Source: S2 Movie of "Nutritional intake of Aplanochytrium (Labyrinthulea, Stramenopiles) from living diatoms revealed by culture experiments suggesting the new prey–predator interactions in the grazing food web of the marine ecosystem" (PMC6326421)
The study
Labyrinthuleans are marine heterotrophic protists that produce fine, thread-like extensions called ectoplasmic nets. The authors grow labyrinthulean strains together with diatoms in two-membered cultures, to ask where these organisms get their nutrients.

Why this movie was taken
It is part of the basic live description of one such culture, Aplanochytrium sp. (strain SEK 717) with the diatom Skeletonema marinoi-dohrnii complex (strain NIES 324), in f/2 algal inorganic medium. It is a single-panel time-lapse in differential interference contrast (DIC), with no fluorescent marker or stain reported; colours are those of the transmitted-light image. Aplanochytrium vegetative cells are spherical, 5–10 µm across, and their ectoplasmic nets, seen as thin lines, can exceed 50 µm in length. Living Skeletonema cells have a yellow chloroplast. The movie covers 4 h 20 min in 261 frames, so about 1 min per frame (calculated); no clock is printed. Scale bar (black, lower left) 10 µm.

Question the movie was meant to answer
How do the ectoplasmic nets, the Aplanochytrium cells and the diatom cells behave relative to one another over several hours?

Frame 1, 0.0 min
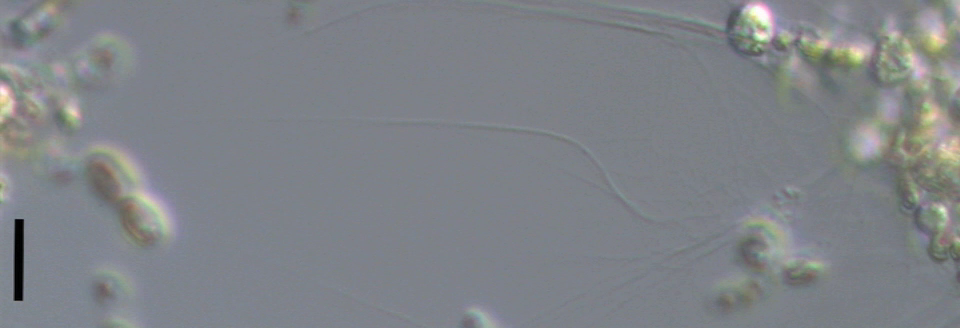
Two organisms share this culture: Aplanochytrium, a heterotroph that cannot photosynthesise, and the photosynthetic diatom Skeletonema. Because f/2 medium supplies essentially no organic food, the diatoms and what they release are probably the main carbon source. In labyrinthuleans generally, a cortical organelle called the bothrosome gives rise to the ectoplasmic net, a branching, membrane-bound extension of the cell free of ordinary organelles. Nets anchor cells, carry digestive enzymes and absorb nutrients, and in some members they support gliding. The movie asks whether these threads find and hold diatoms, and whether cells or prey then move along them.

At the start, the nets are already extensively deployed. A rounded, refractile cell about 5–6 µm across, probably Aplanochytrium, sits at the edge of the large aggregate, and a bundle of threads runs from it for roughly 50 µm across open medium. A second long, curved thread and a fan of finer ones converge near a small cell cluster. The aggregate includes cells with pigmented contents, probably diatoms with chloroplasts, mixed with rounder, paler or granular cells. Some faint threads reach toward it, but overlap and defocus hide any contacts. One frame cannot show whether threads are growing, retracting or under tension, or whether any diatom is being consumed.

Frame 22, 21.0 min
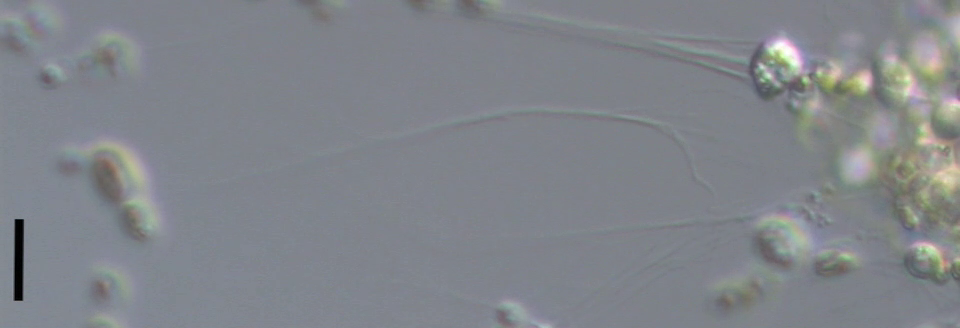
One *Skeletonema* cell abruptly collapses while the ectoplasmic nets are being remodelled within minutes. Between 3 and 5 min the nearer cell of the diatom pair across the gap shrinks from a full, pigmented oval to a smaller granular body, and the pair's combined pigmented area, rim included, falls from about 68 to 52 µm². Its partner stays full and both keep their places, so drift or defocus explains this poorly. The protoplast has probably contracted; in other co-cultures of this strain, content contraction is taken as a sign of predation (PMC13685785). No thread is resolved on the pair at that moment, so the cause is not shown.

The probable Aplanochytrium cell moves about 5–6 µm while the pair stays, so stage drift cannot explain it. Its bundle opens into several nearly straight strands, consistent with tension, and pigmented cells come into view beside it. The long curved thread bows outward over the first 10 minutes and its bend travels over 10 µm toward the aggregate, suggesting slack or a moving attachment. The small cell cluster edges about 2–3 µm toward the aggregate, while a cell mass beyond the pair backs out of view.

Net pulling is a plausible cause, but the aggregate itself is also settling, and cell gliding or local flow could contribute.

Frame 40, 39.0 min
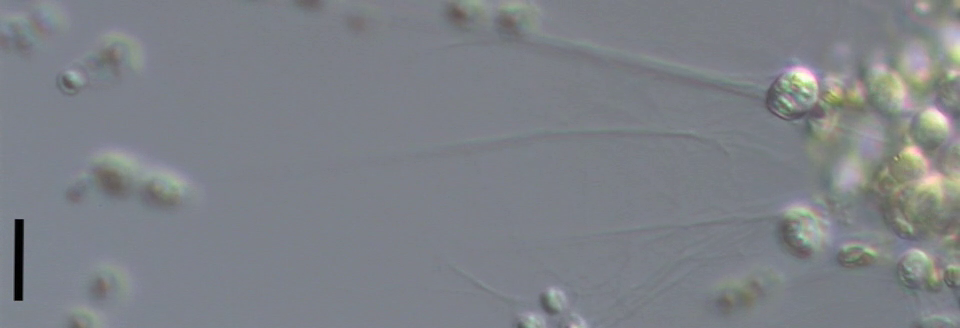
The second *Skeletonema* cell of the pair now collapses as well, while the culture draws together. At 37–39 min the outer diatom's long pigmented body shortens to a small rounded one, and the pair's pigmented area drops from about 42 to 28 µm² in two minutes. A pigmented cell beside it keeps its appearance, so a focus change is an unlikely cause. Contraction of its contents, as in its neighbour earlier, fits best; attack through the nets is plausible, but contact is unresolved and digestion is not shown.

Cells outside the aggregate move toward it and cells inside it shift the opposite way, so the mass is compacting; some pigmented cells hardly move, which argues against drift. The diatom pair pivots until its long axis points toward the aggregate, its nearer cell swinging about 5 µm. The curved thread's faint end extends toward this pair and its arc flattens, so the thread is probably taking up tension. The probable Aplanochytrium's splayed strands close into one straight bundle, while two pigmented cells at its far end advance about 5 µm. The small lower cell covers a similar distance at roughly 0.3 µm/min, and others follow it into view.

Net shortening, perhaps actin-based, could reel cells in; gliding along threads remains possible for the Aplanochytrium cells.

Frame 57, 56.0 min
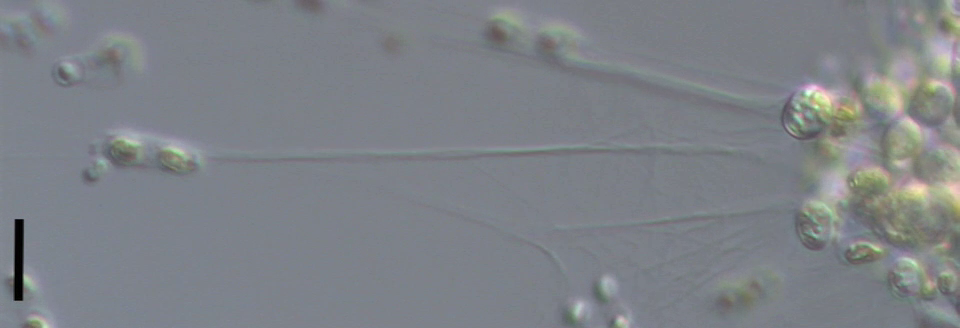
The long curved thread has now pulled nearly straight, and the Skeletonema pair at its far end moves with it, so that net is probably attached to the diatoms and under tension. Most of the change comes after about 48 min: the pair shifts roughly 3 µm, mainly sideways into line with the thread, and enters its focal plane while other cells stay defocused. It has hardly been reeled in yet. In focus, each diatom shows a small, still pigmented mass inside a wider clear outline, which confirms that its contents have contracted within the frustule.

Shortening is clearer in the neighbouring bundle. Its two pigmented cells advance about 5–6 µm, outpacing the probable Aplanochytrium cell's 2–3 µm shift, so the visible span drops by roughly 3 µm; tilting could account for part of this. The small lower cell keeps coming at 0.3–0.4 µm/min, and the aggregate's facing cells still shift inward.

Gathering is not universal: near the lower edge one cell jumps about 5 µm away at 42–43 min while its neighbour slides about 4 µm the same way over several minutes, perhaps after a tether released, or pulled by an unseen net. How the diatoms lost volume, and whether anything is taken up, remains unshown.

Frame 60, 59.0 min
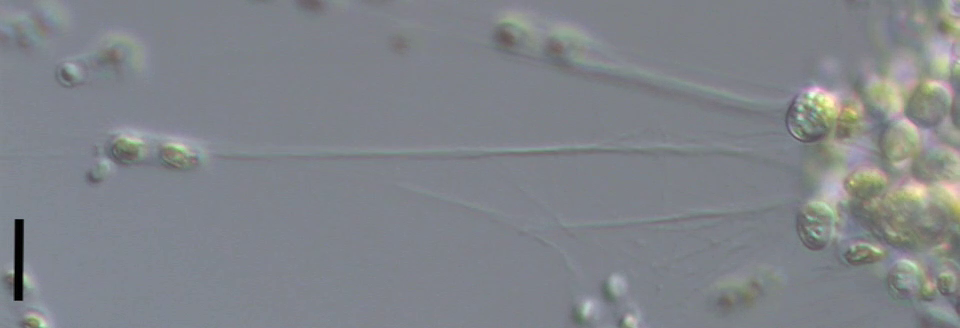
The ectoplasmic nets keep drawing cells in, slowly and unevenly. The two pigmented cells on the upper bundle advance about 1 µm, while the probable Aplanochytrium cell shifts only about half as far the same way, so the span shortens slightly. The small lower cells continue at about 0.3 µm/min, and as they advance the curved thread leading to them loses its sharp bend. That fits a branch taking up slack, and it seems to meet or cross a neighbouring thread, so load may be shared through the network.

The Skeletonema pair moves less than 0.5 µm although its thread stays straight, so tension alone is not yet reeling it in. A defocused pigmented group below stays put, arguing against general drift.

Granules inside the probable Aplanochytrium cell and the oval cell below it rearrange from minute to minute within steady outlines, suggesting active cytoplasm, though slight rotation or focus change could contribute. The diatoms' contracted contents keep their size and colour, so no further loss is visible.

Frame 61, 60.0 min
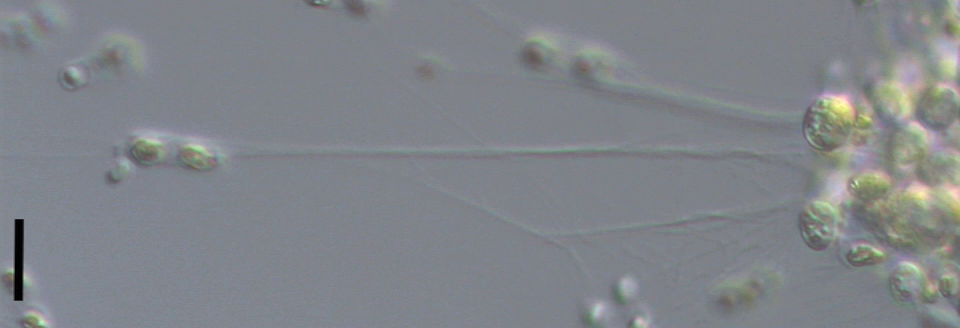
The ectoplasmic network moves in a sudden, coordinated jerk instead of its earlier slow creep. In one minute the *Skeletonema* pair, previously almost stalled, advances about 2.5 µm along its still-straight thread, with its small attached neighbour. The upper pigmented pair moves about 4 µm, and the rounded cell at its bundle's other end about 2.5 µm, so their span shortens by roughly 1.5 µm.

The lower cells travel only 1–1.5 µm, while the oval cell and the defocused pigmented group hardly move. That unevenness rules out simple stage drift. The branched thread straightens into a taut Y, so load is probably being shared across it. Stored tension released when a distant anchor slipped is a plausible cause; rapid net contraction or local flow is also possible.

The rounded cell's granules shift and a yellow-green area looks larger, probably through rotation, focus or an overlapping cell. This makes its identification as *Aplanochytrium* less secure, and ingestion is not shown.

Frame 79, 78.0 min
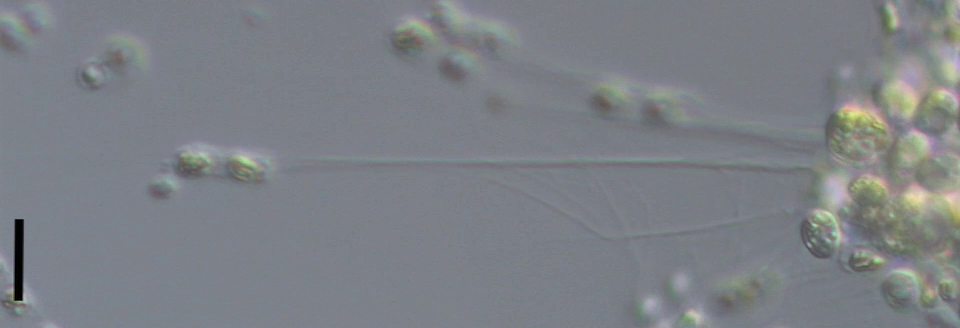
The ectoplasmic net now hauls the *Skeletonema* pair in steadily, about 5.5 µm in 18 min (0.3 µm/min), with its small companion cell trailing. The rounded cell at the aggregate edge moves about 2 µm by about 69 min, then nearly stops against its neighbours, while the oval cell stays in place. The diatoms keep coming, so the span really shortens and the aggregate probably acts as the anchor.

The Y-junction travels about 7 µm, together with the lower cells. Net material itself is therefore moving inward, favouring retraction over gliding along fixed tracks. Its outer arm bows as the central thread stays straight, suggesting that load is redistributed. The upper pigmented pair advances about 9–10 µm, and more cells enter behind it, abruptly at about 70 min. An actin-based contraction or membrane resorption could drive this.

The rounded cell overlaps a small pigmented neighbour until their outlines merge, while its contents rearrange. Overlap or rotation explains this as well as engulfment. The hauled diatoms' contracted contents show no further loss of colour.

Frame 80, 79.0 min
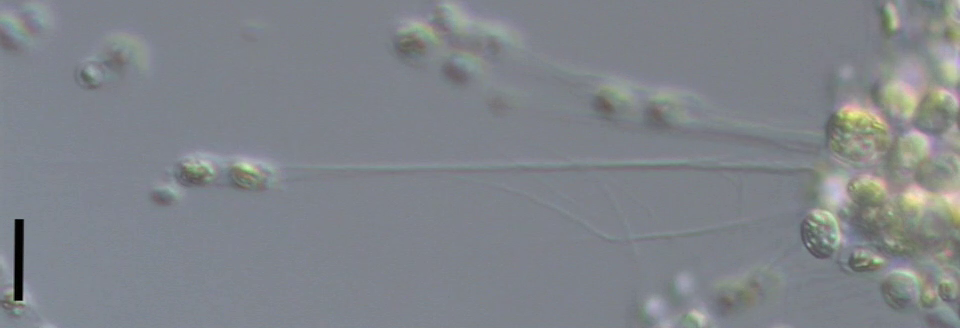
The ectoplasmic net adds a brief sideways swing to its slow hauling. In one minute the *Skeletonema* pair shifts about 1 µm across its thread, toward the branched net, but only about 0.3 µm toward the aggregate, so reeling continues at about the earlier rate. The pair and its small companion move together with almost unchanged spacing, as expected of a tethered chain. The thread shifts most near the diatoms and hardly at all at the aggregate, so it pivots about a fixed anchor while staying straight and probably taut.

The Y-junction advances by less than 1 µm, and the upper pigmented cells about 0.3 µm, while the aggregate and the distant cells beyond the pair stay put, arguing against stage drift. Fine side branches toward the Y may be pulling the main thread sideways, though local flow or a slipping attachment could also do this.

Near the leading diatom the thread seems to split into two faint strands, perhaps spreading its grip, but contact is unresolved. The diatoms' contracted contents keep their colour, so no uptake is visible.

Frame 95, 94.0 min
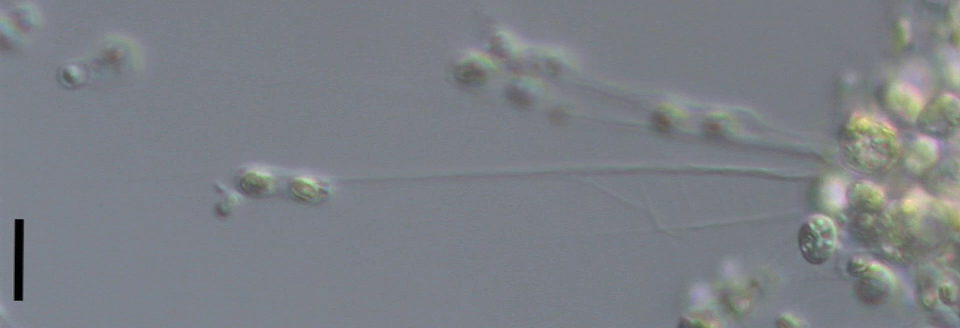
The ectoplasmic net now hauls its whole load inward faster and without pause. The *Skeletonema* pair advances about 7 µm in 15 min, near 0.5 µm/min against the earlier 0.3, with its small companion at fixed spacing. The upper pigmented pair, the group trailing behind it and the Y-junction travel a similar 6.5–8 µm, although they lie at very different distances from the aggregate.

Uniform contraction would move distant points more than near ones. Nearly equal travel suggests instead that thread is taken up mainly near the aggregate, probably by membrane retraction into the anchoring cells, perhaps actin-driven. The oval cell hardly moves, and an isolated cell beyond the pair drifts about 2 µm the opposite way, so general flow fits poorly.

The main thread now bows slightly as the pair swings toward the Y, so it is not under pure end-to-end tension; side branches may be loading it. The two strands suspected near the leading diatom now appear as one, so a spreading grip is less secure. Granules rearrange in the oval cell. The diatoms' contracted contents keep their colour during transport, so no progressive digestion is visible.

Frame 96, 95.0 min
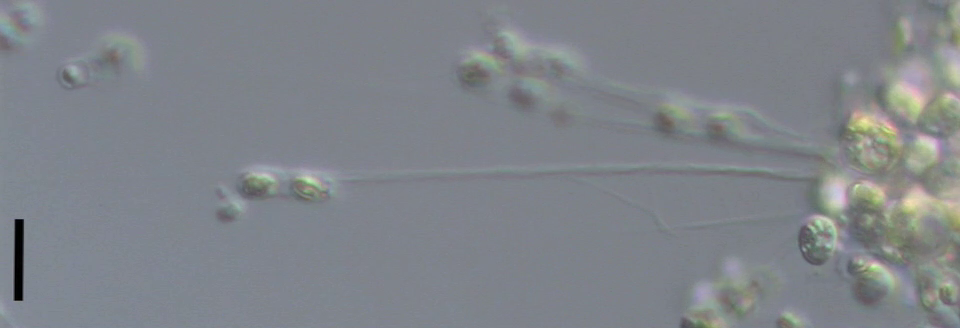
The ectoplasmic net keeps hauling its load inward this minute. The upper pigmented pair and the group trailing it advance about 0.4–0.5 µm and the *Skeletonema* pair roughly 0.3 µm, with its small companion following. The rounded and oval cells at the aggregate edge stay put, so the net is still being taken up against a fixed anchor, probably by retraction into the aggregate.

The side network keeps its layout. The kinked branch still meets the strand from the aggregate, and the junction's faint outward arm remains just resolvable, while the junction itself stays within about 0.5 µm of its place. No strand clearly detaches or is resorbed in this minute; slower take-up would not show over so short a time. The main thread's slight bow hardly changes, so the balance of pull along it is probably steady.

Granules in the oval cell rearrange within a steady outline, consistent with active cytoplasm or slight rotation. The diatoms' contracted contents keep their colour, with no sign of further loss.

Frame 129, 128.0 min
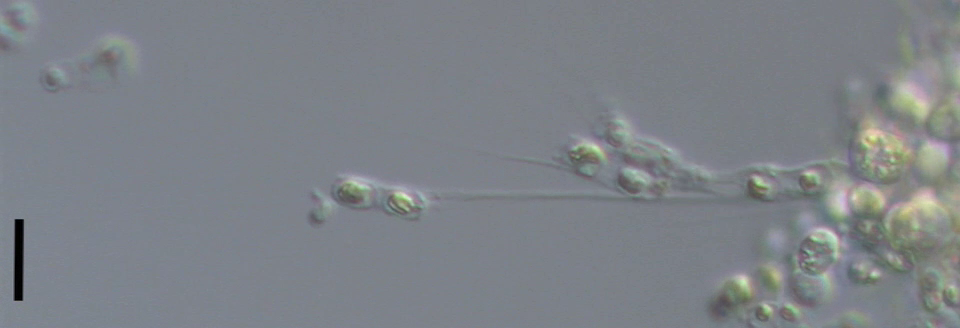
The ectoplasmic nets keep reeling cells in, and separate tethers now come together. The *Skeletonema* pair advances about 11 µm, slowing from roughly 0.5 to 0.3 µm/min, while the upper pigmented pair covers about 13–14 µm, some 11 µm of it inward, nearly reaching the aggregate. The group trailing it gains about 13 µm inward and swings against the main thread, which loses its bow. Tension, and perhaps adhesion or fusion between threads, could align them.

The gap between that group and the upper pair closes by almost 3 µm, so the bundle itself probably shortens too; this qualifies my earlier view that retraction occurs mainly at the aggregate. The kinked branch moves inward until about 112 min and then disappears, through resorption, merging or defocus.

A pale round cell moves about 7 µm outward beneath the nearly stationary oval cell, leaving its pigmented neighbour behind. Gliding by *Aplanochytrium*, or a pull from the cells below, could explain this. As they come into focus, the captured diatoms carry small pigmented masses inside wider clear outlines, so their contents had contracted before delivery; uptake itself is not seen.

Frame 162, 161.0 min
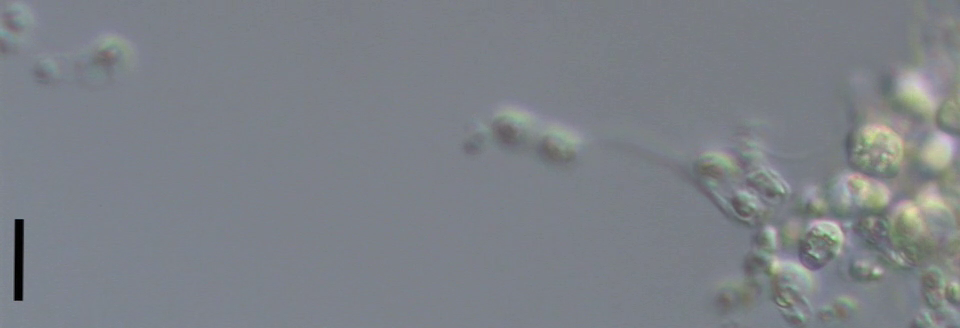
The ectoplasmic net delivers its trailing group to the aggregate edge, and both sides of the gap close. The group advances about 16 µm, while a lower cluster moves about 7 µm toward it, mostly before 144 min. By 150 min they nearly touch, and a thread along the group's underside leads toward that cluster. Tension has probably shifted to this side, so the aggregate is not a wholly fixed anchor.

The *Skeletonema* pair advances about 20 µm, near 0.6 µm/min, roughly double its latest rate. It closes on the group by almost 4 µm, so that stretch of net also shortens, and retraction is not confined to the aggregate. Its thread curves as the group tilts and the pair swings sideways out of focus, which explains its duller pigment.

The upper pigmented pair slows as it docks. The oval cell stays put and distant cells hardly move, so bulk flow is unlikely. Within the docked group, several cells are nearly transparent outlines with small residues, probably largely emptied diatoms, so what arrives is at least partly spent prey. Their contents' fate is not shown.

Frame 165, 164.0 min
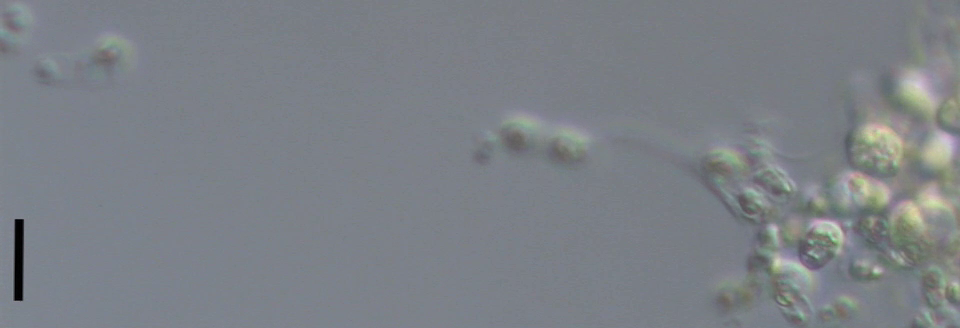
The ectoplasmic net goes on retracting, but its leading end now seems partly held up at the aggregate edge. The trailing group advances only about 0.8 µm, mostly in the first two minutes, while the cells it has met below stay nearly still, so crowding or adhesion there probably resists further travel.

The *Skeletonema* pair advances about 1.2 µm, also mainly by 163 min, a slower pace than the roughly 0.6 µm/min average before. Its gap to the group therefore barely closes, and most of this motion is transmitted along the chain rather than produced by shortening of that stretch.

In the last minute the pair swings almost 1 µm sideways with little inward progress, its companion moving with it. The oval cell and distant cells stay put, so this is not stage drift. The connecting thread remains arched, which fits a changing pull direction or partial slack, although local flow could push the suspended pair. Digestion remains unshown.

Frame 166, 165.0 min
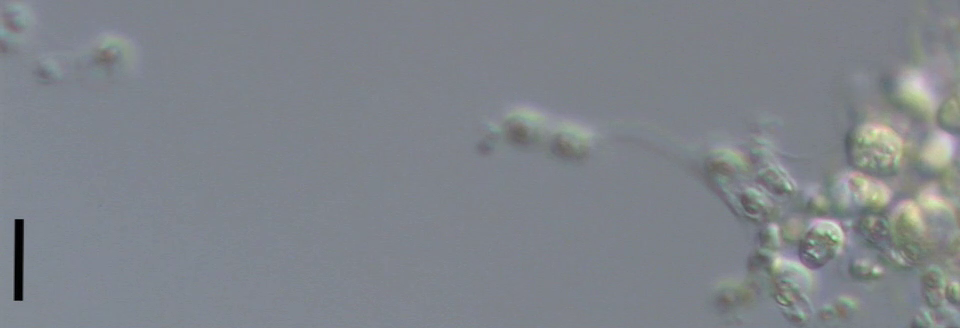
The ectoplasmic net still tethers the *Skeletonema* pair, and the diatoms now swing back the other way, undoing most of the sideways excursion of the previous minute. The pair moves about 0.6–0.9 µm across the line of pull, opposite in direction to the earlier swing, and about 0.4 µm toward the aggregate. Displacement grows along the chain: the leading diatom moves about 0.6 µm sideways, its partner 0.9 µm and the small companion about 1 µm. The chain is therefore rocking about its tether while staying linked.

The arched thread shifts with the diatoms near their end and much less near the docked group, so it is flexible and probably not fully taut. The group advances about 0.3 µm, which fits the earlier idea that crowding at the aggregate edge slows it. The oval cell and the distant cells stay put, ruling out stage drift. A back-and-forth swing suits a suspended, slack chain rocked by weak local flow better than a sustained change in net pull, though brief changes in pull could look similar. The diatoms show no further change in content, though defocus limits any judgement of their pigment.

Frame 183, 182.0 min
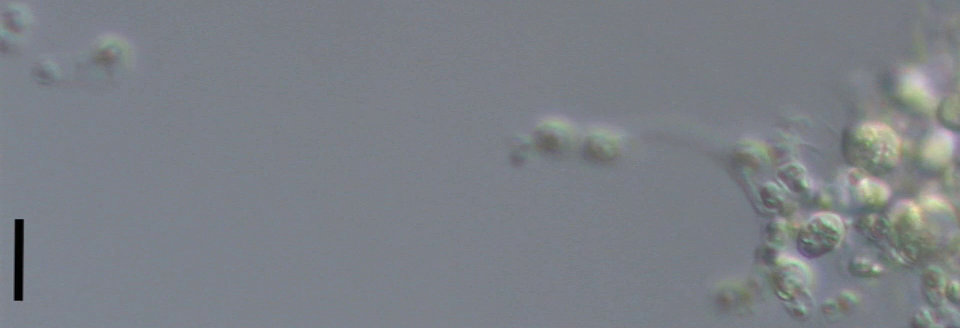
The ectoplasmic net resumes pulling the whole chain inward, then loses pace. The docked group's outer pigmented cell travels about 3 µm, most of it before 174 min, so crowding at the aggregate edge had not stopped it for good. The *Skeletonema* pair follows about 3.8 µm, slowing from roughly 0.3 to 0.15 µm/min, with its companion at nearly fixed spacing. The thread between pair and group shortens by well under 1 µm, so most of the pull is passed through the group. The diatoms also turn partly into line with this thread, as expected if it is loaded again.

The group's inner cells advance only about 2 µm and the lower cells about 1 µm, so the group packs closer while staying linked by its underside thread. Resistance from these neighbours probably slows the chain, though weakening retraction is possible. Distant cells stay put, arguing against drift. The oval cell shifts about 1 µm and its granules rearrange, probably partly through rotation. No digestion is visible.

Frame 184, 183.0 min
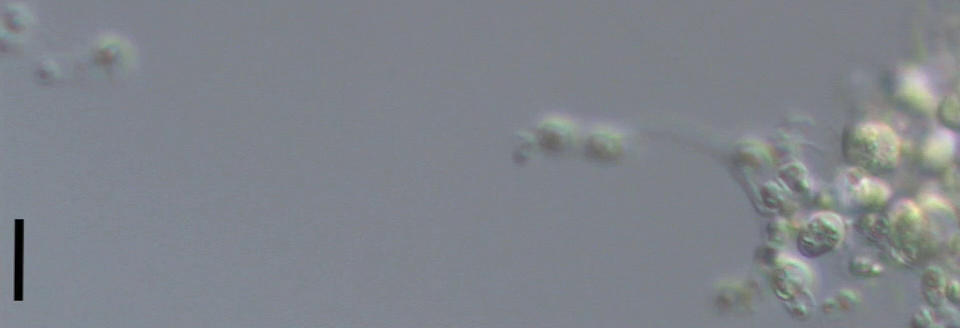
The ectoplasmic net barely retracts this minute, extending the slowdown seen since about 174 min. The *Skeletonema* pair moves about 0.3–0.4 µm, partly inward and partly across the line of pull, with its small companion following. The docked group's outer cell advances only about 0.2 µm, near the limit of measurement. The thread between them keeps its shallow arch, so the tether holds but shows no new shortening. The distant cells and most of the aggregate stay put.

The clearest change is inside the large granular cell at the aggregate edge, about 7 µm across. Its granules redistribute within a steady outline, while a yellowish patch in its upper part keeps its place. This weakens my earlier suggestion of rotation and favours cytoplasmic movement, although a slight focus change or a stationary overlapping cell could look similar. The patch might be diatom pigment within or behind the cell, so the frames show neither ingestion nor digestion.

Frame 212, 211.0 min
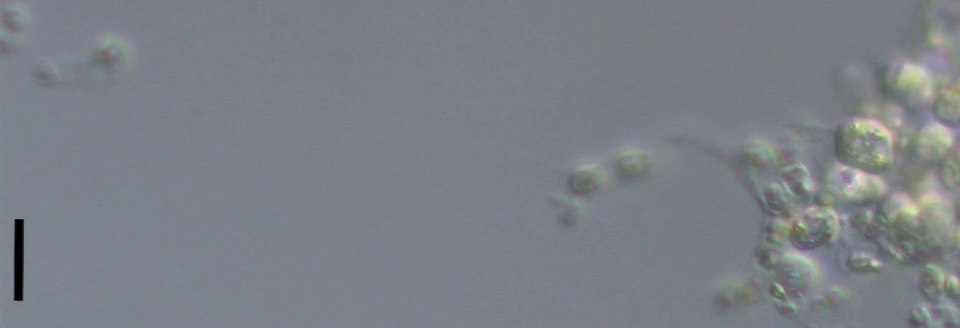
The ectoplasmic net still holds the *Skeletonema* chain, but it hauls slowly while the chain swings. The pair gains only about 3.5 µm inward in 28 min, near 0.12 µm/min. It also rotates by roughly 30°, mainly during 188–192 and after 206 min. Displacement grows from about 4 µm at the leading diatom to nearly 10 µm at the small companion, so the chain pivots as a linked unit around a flexible tether. Its gap to the almost stationary docked group closes by about 2.5 µm, through net shortening, deeper arching or both. Local flow could drive the swing.

Several aggregate cells shift about 1 µm toward the captured chain, while distant cells stay put; net tension or internal repacking could do this.

In the large granular cell, granules leave a clearer centre and yellowish material now lies near opposite edges, so the patch is not stationary as I suggested. Cytoplasmic rearrangement, vacuole expansion or rotation could explain this; its identity remains uncertain, and digestion is not shown.

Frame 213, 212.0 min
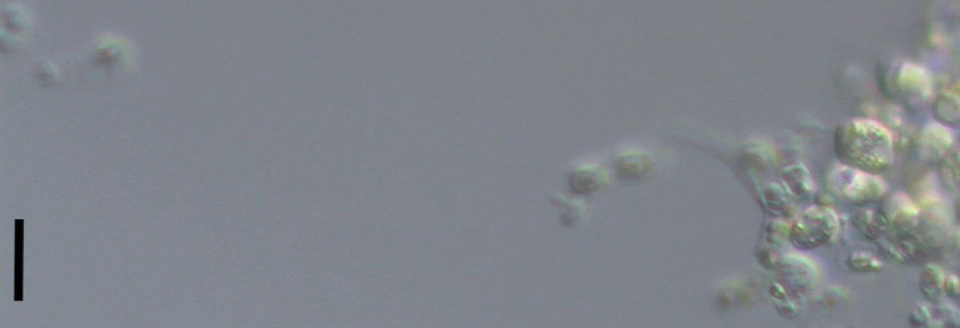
The ectoplasmic net holds the *Skeletonema* chain almost still this minute, with no measurable hauling. The leading diatom and the docked group stay within about 0.2 µm of their places, and the thread between them keeps its arch. Only the small companion shifts, by roughly 0.3–0.4 µm, so the end of the chain still pivots a little on a flexible, probably slack tether.

The large granular cell is more active. Its granules regroup within a steady outline, and the clear area moves from the centre toward the side facing the aggregate, while yellowish material stays near two opposite edges. This fits cytoplasmic movement better than rotation of the whole cell. It also weakens my suggestion of an expanding central vacuole, although a slight focus change could contribute. The yellowish material remains unidentified, and neither ingestion nor digestion is shown.

